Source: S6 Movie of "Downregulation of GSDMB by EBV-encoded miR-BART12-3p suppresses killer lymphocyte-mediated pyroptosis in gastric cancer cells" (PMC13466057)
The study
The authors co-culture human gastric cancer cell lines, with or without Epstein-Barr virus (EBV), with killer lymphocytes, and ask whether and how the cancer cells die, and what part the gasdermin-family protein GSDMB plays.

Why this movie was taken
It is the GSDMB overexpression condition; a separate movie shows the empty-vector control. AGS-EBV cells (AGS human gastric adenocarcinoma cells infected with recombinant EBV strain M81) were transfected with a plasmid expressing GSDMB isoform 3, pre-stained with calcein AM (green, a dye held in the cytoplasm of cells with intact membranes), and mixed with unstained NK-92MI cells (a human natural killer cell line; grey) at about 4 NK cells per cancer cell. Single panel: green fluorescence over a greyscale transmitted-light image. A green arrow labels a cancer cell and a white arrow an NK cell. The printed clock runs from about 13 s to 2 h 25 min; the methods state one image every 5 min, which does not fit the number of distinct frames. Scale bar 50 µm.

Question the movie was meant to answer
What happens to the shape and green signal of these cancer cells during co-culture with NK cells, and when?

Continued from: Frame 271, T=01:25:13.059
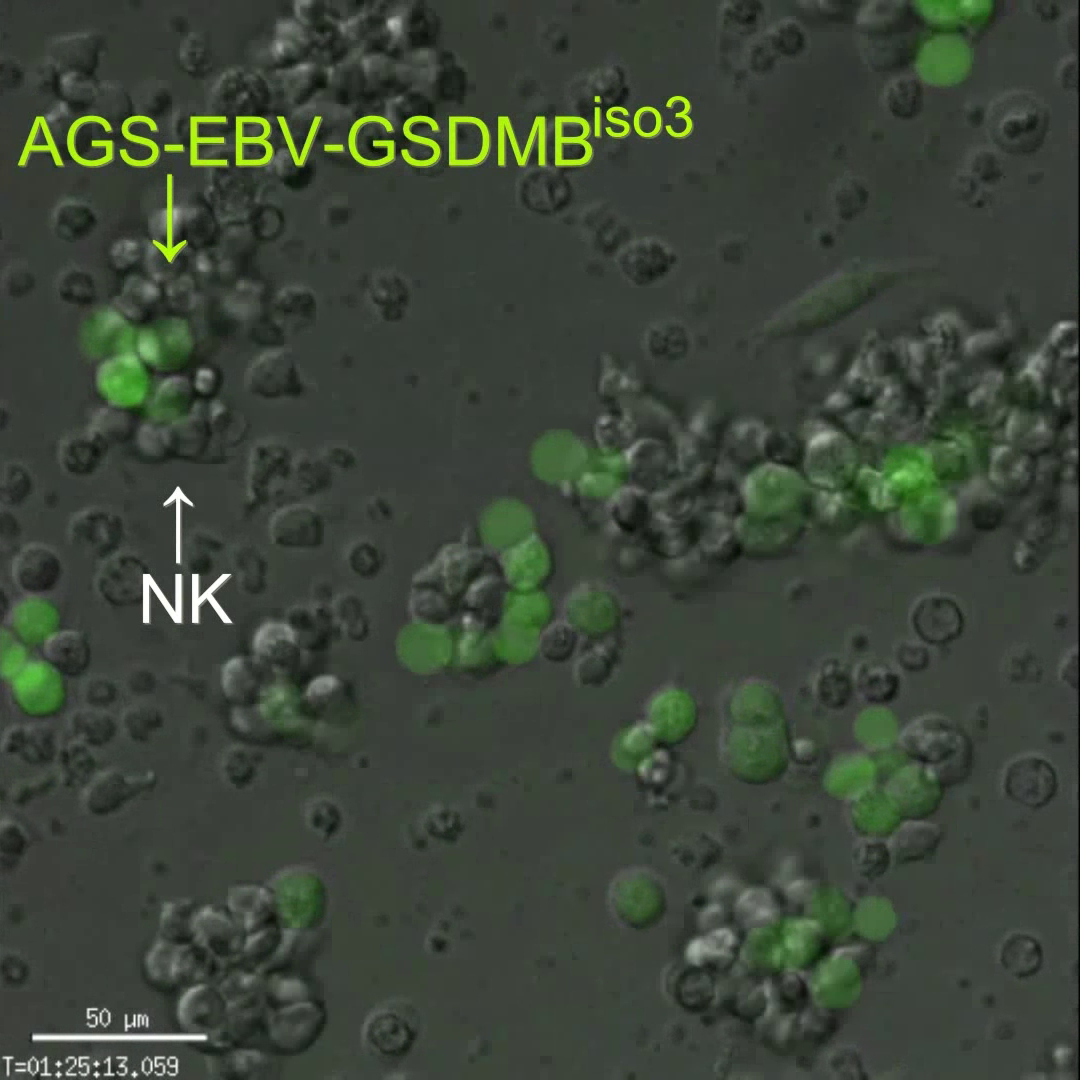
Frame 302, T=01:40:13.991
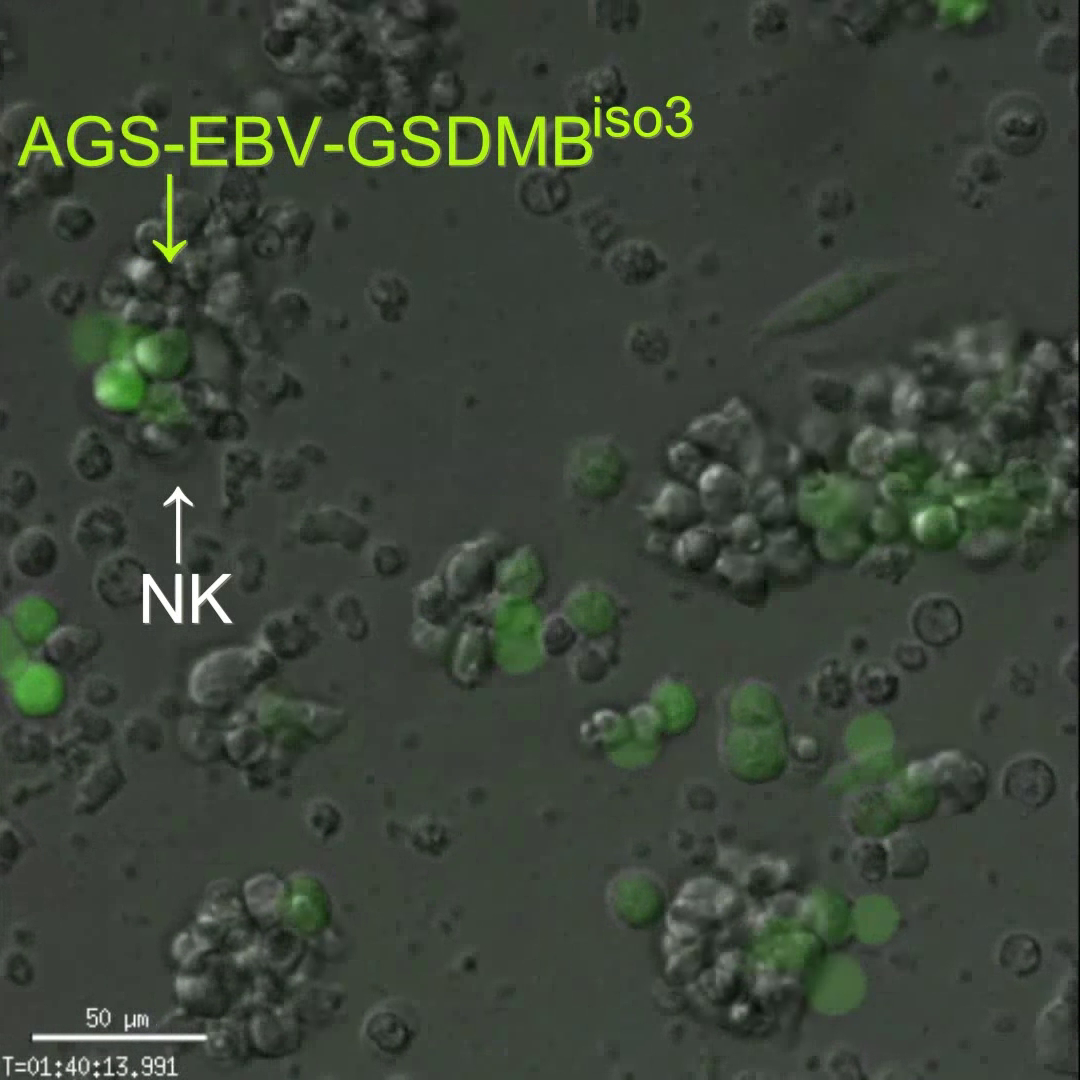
Most of the cancer cells have now passed from blebbing to lysis, and at least four more probably lose their barrier, bringing the count to about sixteen. By 90 min the cell at the free end of the NK band has lost its large pale bleb and dimmed. In the NK-centred group the upper balloon goes with its cell's dye, and the spread cell at the lower edge, away from the bright right-hand pair, empties together with its own balloon. In the group beside the first ghost, a cell and an adjoining calcein-filled body fade between 95 and 100 min, so any sealed compartments there eventually fail too.

Survivors keep swelling: a balloon beside the lower cluster widens from about 14 to 17 µm and pales, which fits continued water entry diluting the cytosol. At the upper edge a bleb vanishes while adjoining signal stays bright, so it may have been sealed off.

The NK band contracts, carrying the largest pair's ghosts inward but leaving the free-end ghost behind. Within it, the brightest mass breaks up and dims by 95 min; lysis is likely there, but overlap prevents counting. The left-edge cells remain filled.

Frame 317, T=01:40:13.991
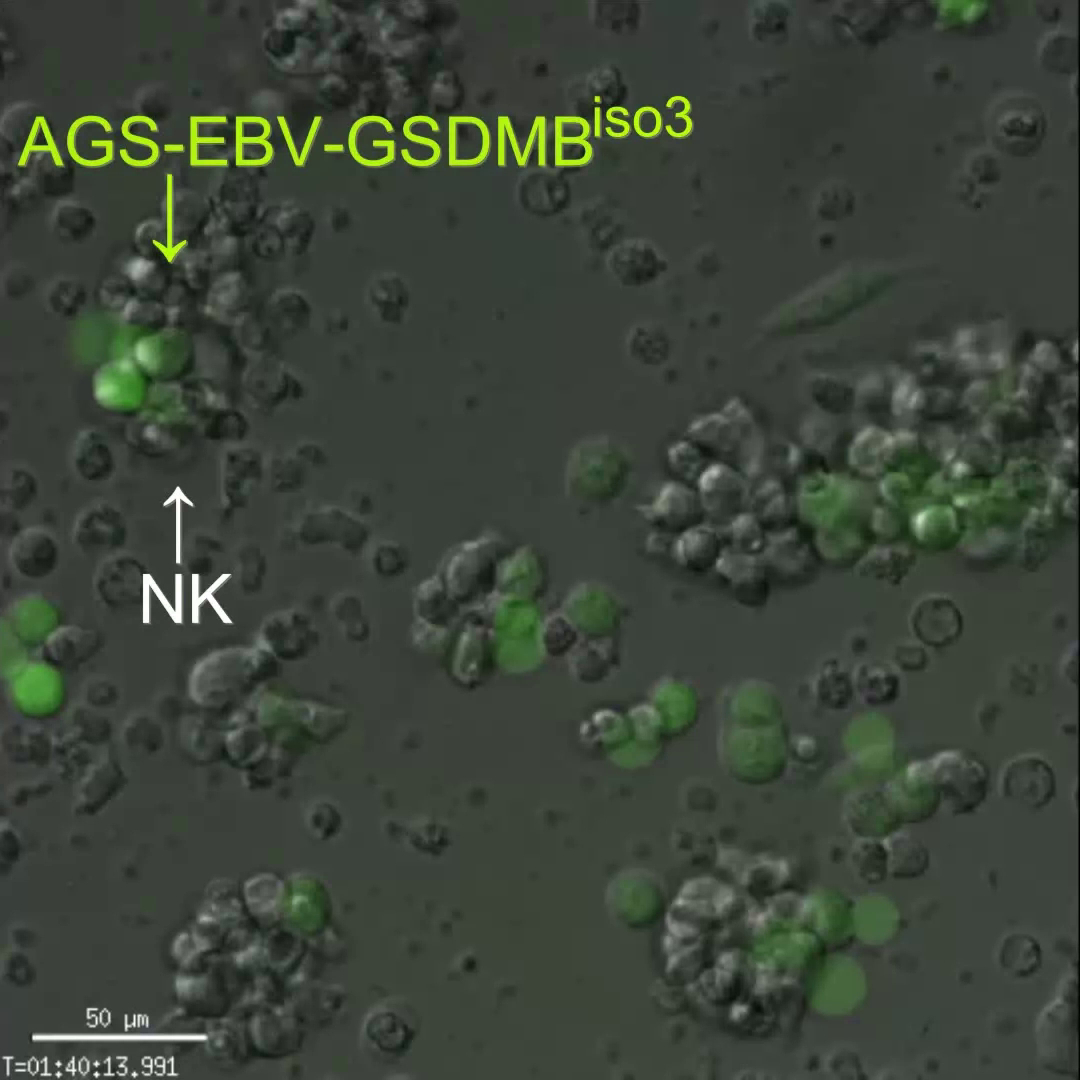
No biological time passes here: the printed clock stays at 1 h 40 min, so this is the same moment and the count of losses remains about sixteen. Every ghost, bleb and NK cluster keeps its place and outline. The slight softening of calcein in some cells is image processing, not dye escape, and the unchanged balloons beside the lower cluster say nothing about whether swelling has paused.

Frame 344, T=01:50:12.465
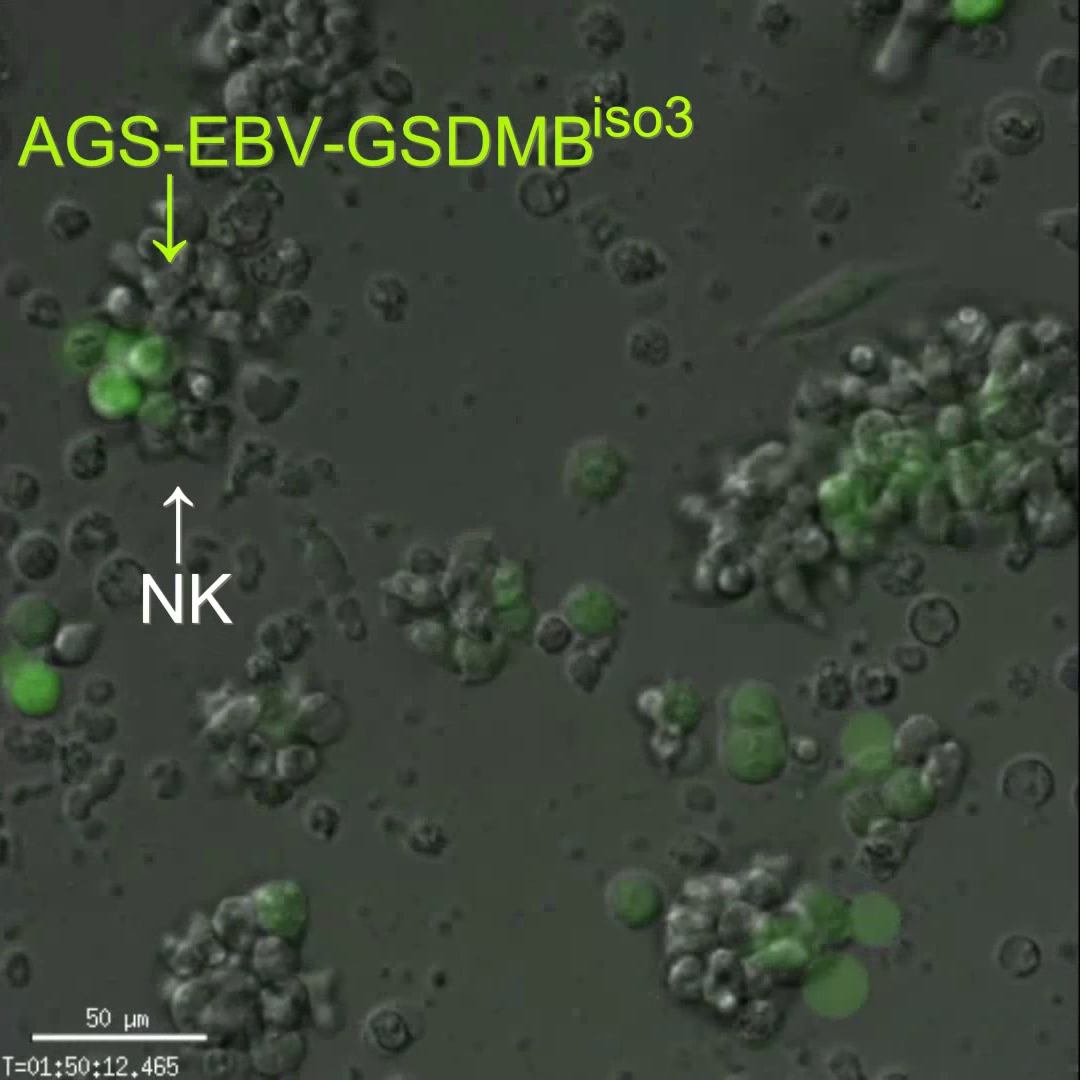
Lysis reaches some of the longest survivors, with at least three more cancer cells probably losing their membrane barrier, bringing the count to about nineteen. By 1 h 45 min, the remaining bright cell beside the first ghost turns dim and granular as its pale bleb vanishes, and the bright signal and rounded bleb at the right of the NK-centred group collapse. By 1 h 50 min, the upper left-edge cell has dimmed beside an unstained cell, presumably NK, while its lower neighbour stays filled.

In the large NK mass, the remaining bright sphere disappears and calcein becomes patchy, so further lysis is likely but not countable. Its members continue to rearrange, many of them elongated, which fits crowded, motile NK cells still pulling the aggregate inward.

The lower cluster's balloons hold dye, the larger reaching about 18.5 µm. They are pale and smooth, which fits osmotic swelling of a still-closed membrane. The brightest arrowed cell also stays filled, so cells still differ in hit timing, GSDMB dose or repair.

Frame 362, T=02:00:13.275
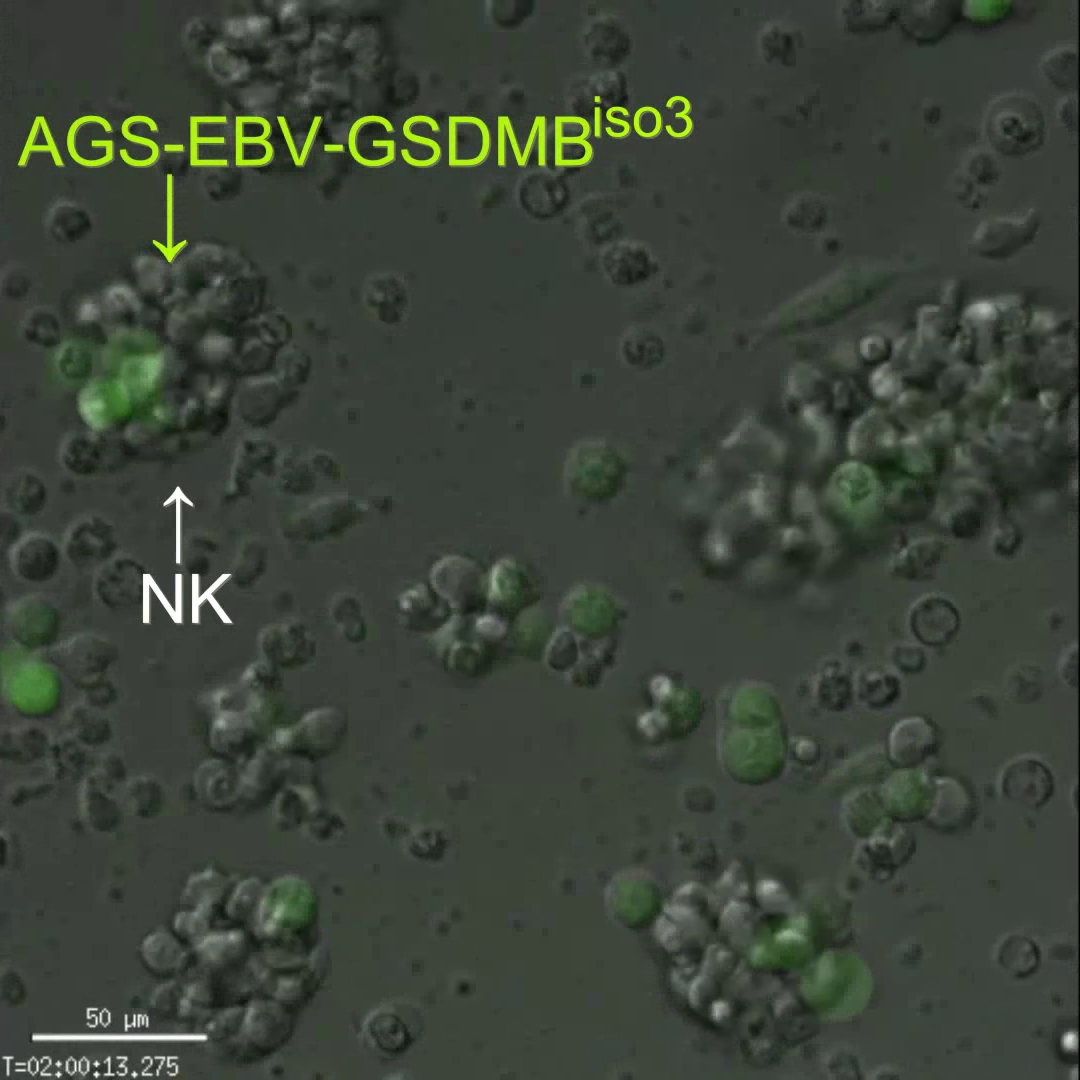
Lysis now continues mainly in cells and blebs that had been swelling for a long time. Between 1 h 55 min and 2 h, the smaller balloon beside the lower cluster vanishes and the body next to it dims, so one more cancer cell has probably lost its barrier, bringing the count to about twenty. Its larger neighbour still holds calcein at about 20 µm, so the two balloons are separate compartments. Over the same five minutes, a pale sphere of about 15 µm beside the first ghost disappears while the adjoining dim cell hardly changes. That fits a sealed-off bleb rupturing on its own.

In the large NK mass, most remaining calcein fades earlier, by 1 h 55 min, leaving a dim, granular round cell; further lysis is likely, but focus and overlap prevent counting. NK cells pack more tightly against the arrowed group, yet its lower cell and the calcein-filled bodies over the upper cell's ghost stay filled, as does the lower left-edge cell. In the central NK group the unstained cells keep shifting around their dimmed targets.

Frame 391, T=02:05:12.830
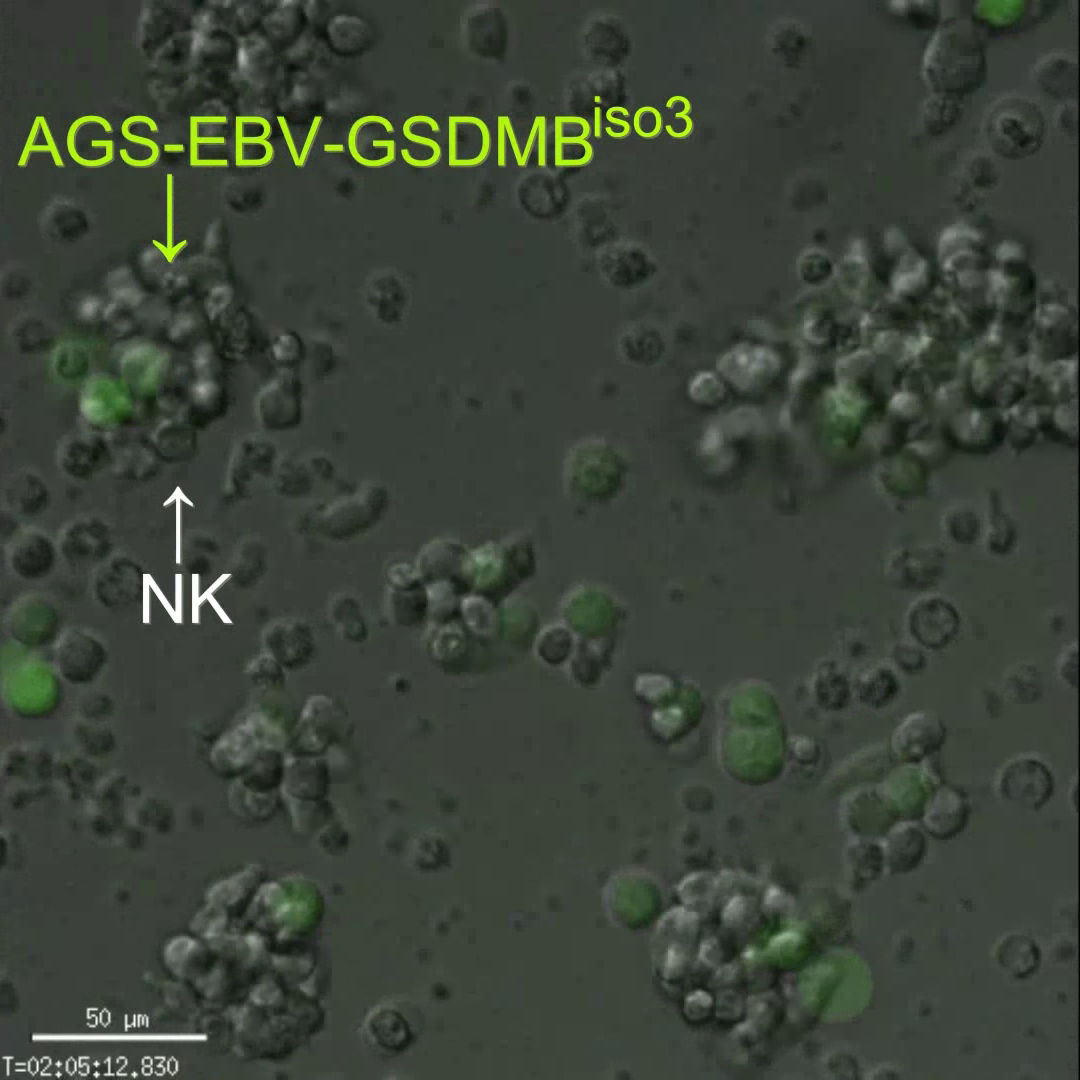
NK cells are now mainly rearranging targets that have already lysed. The large NK mass contracts and shifts away from the centre of the field, reshaping within this five-minute step. The ghost of the upper spindle is no longer stretched out along its edge. Its last adhesions probably gave way and the motile NK cells pulled it in, since a small, faintly calcein-positive body now sits nearby among them, although its identity is unproven. The dim, granular round cell turns irregular, and another dim sphere is exposed at the mass's edge, so residual dye travels with the ghosts.

In the arrowed group, the calcein-filled bodies lying over the upper cell's ghost empty, leaving that cell pale, while its lower partner stays filled. They were probably blebs that had outlasted the cell. The dim, spread cell beneath the pair fades too, probably the twenty-first loss, although overlying NK cells could hide some signal. The balloon beside the lower cluster stays at about 20 µm and still holds calcein, so its membrane remains closed. Unstained cells remain packed around the dim central targets.

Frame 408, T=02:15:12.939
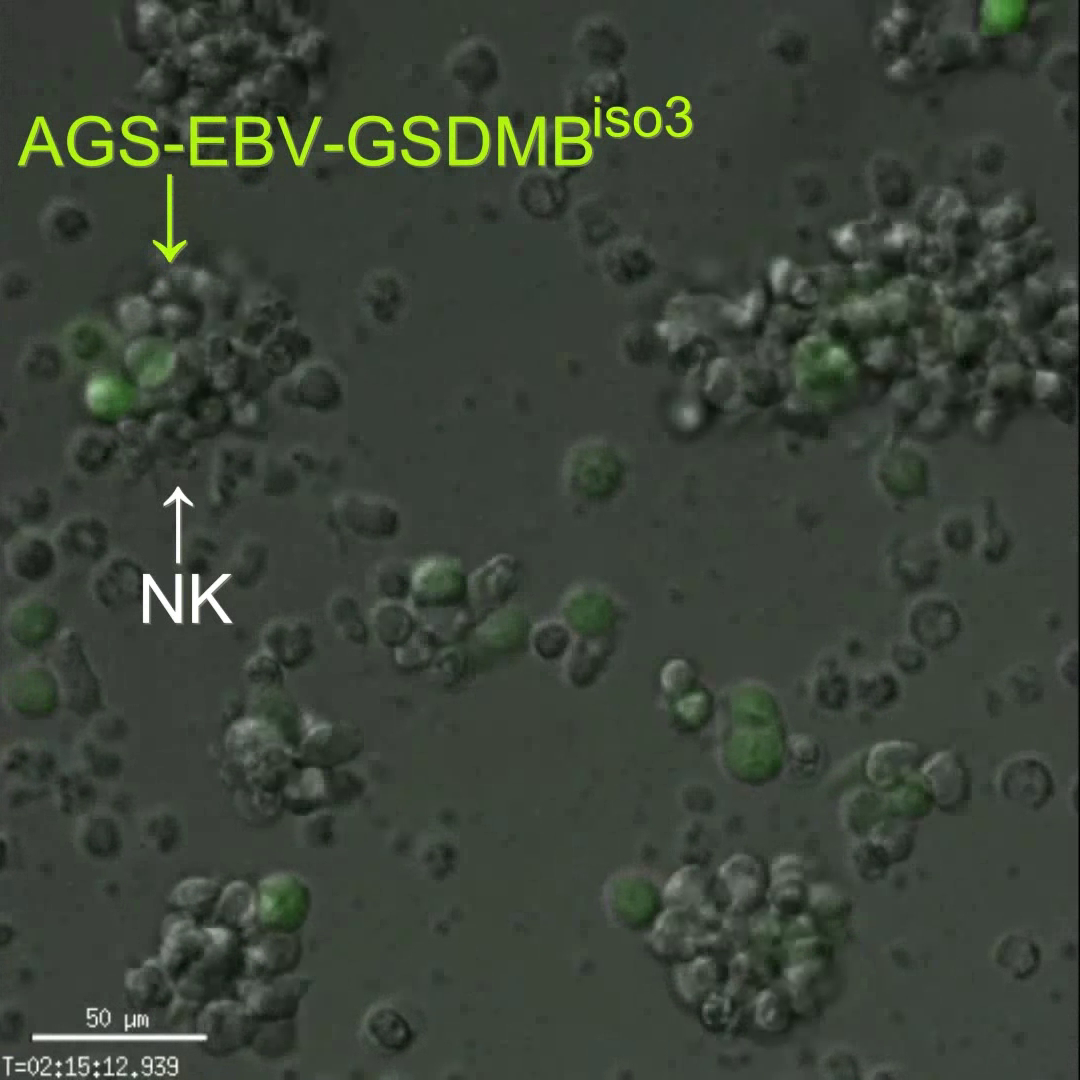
Lysis reaches two long survivors, bringing the probable count to about twenty-three. The balloon beside the lower cluster, which had been swelling for over an hour, is gone by 2 h 10 min, while the bright cell body next to it keeps its calcein until then and dims only by 2 h 15 min. The overstretched bleb therefore probably burst first. Its neck may have sealed long enough to delay the parent's loss, although the two could also be separate cells.

The lower left-edge cell stays bright at 2 h 10 min, then drops to its neighbour's dim level. It had carried calcein-filled blebs on the side facing its partner since about 45 min, and the pale, out-of-focus haze beside it at the field's edge vanishes in the same five minutes. This is again long blebbing followed by sudden drainage of cell and bleb together. An unstained cell, presumably NK, lies elongated beside it, so a recent hit could have contributed.

NK cells keep reshaping the large mass and carry a dim target within the central group, whereas isolated ghosts hold their position and residual dye. The brightest arrowed cell and the upper-edge cell remain filled.

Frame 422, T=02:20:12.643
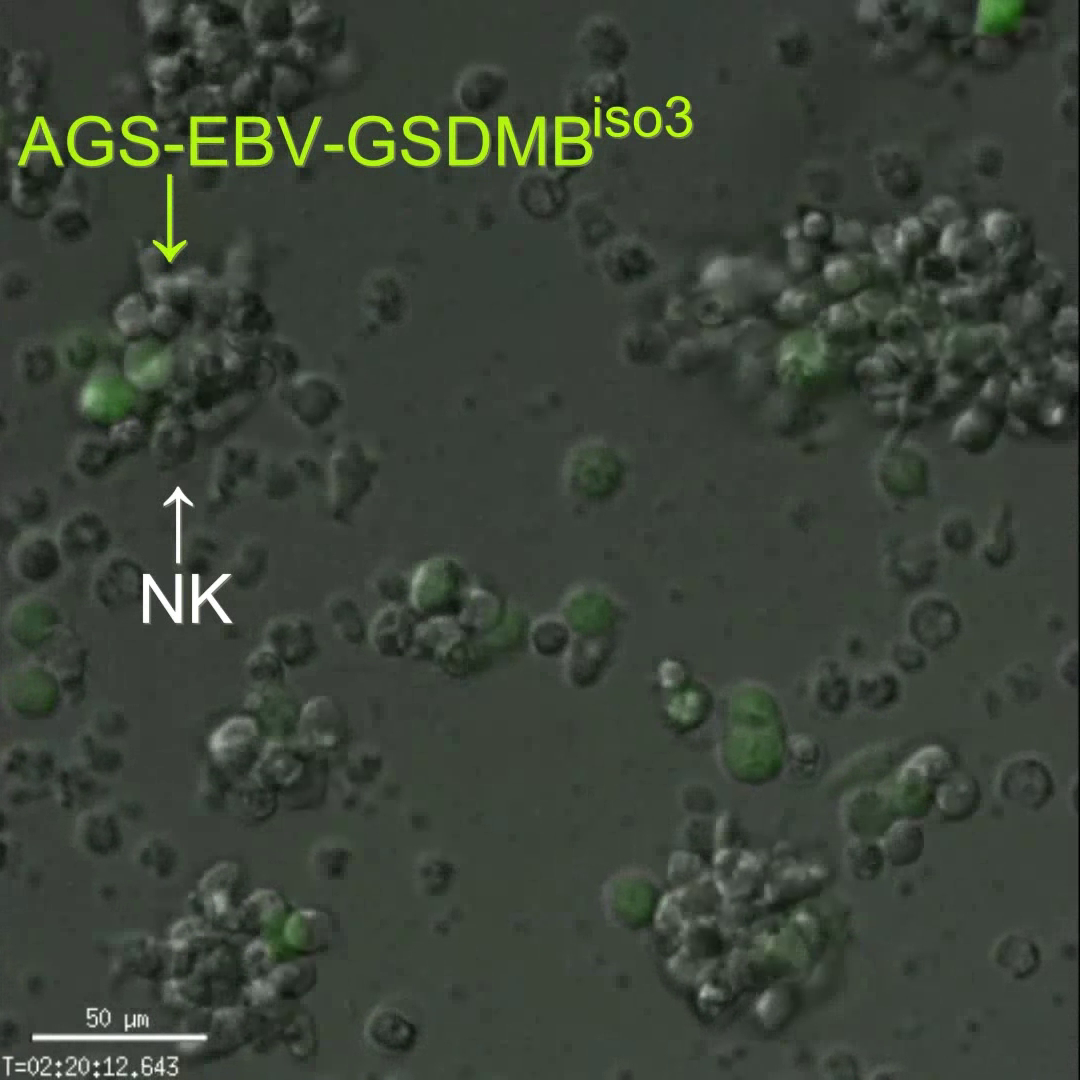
No further cancer cell clearly loses its membrane barrier in these five minutes, so the probable count stays at about twenty-three and the assay is now mostly NK cells remodelling lysed targets. The ghost beside the lower-left NK cluster, which lost its dye more than an hour ago, looks like a small wedge because a round unstained cell, presumably NK, now lies across it. Its weak signal is residual dye in an open cell; the brighter patch lies where the two cells overlap. NK cells therefore still crawl over targets long after lysis.

The large NK mass reshapes again, its near end loosening or lifting out of focus, and carries its granular ghost about 7 µm. The isolated ghosts stay put, so NK motility rather than drift probably drives these movements.

The brightest arrowed cell still holds dye despite dense NK contact, as does the upper-edge cell. Missed hits, low GSDMB or effective repair could explain their survival.

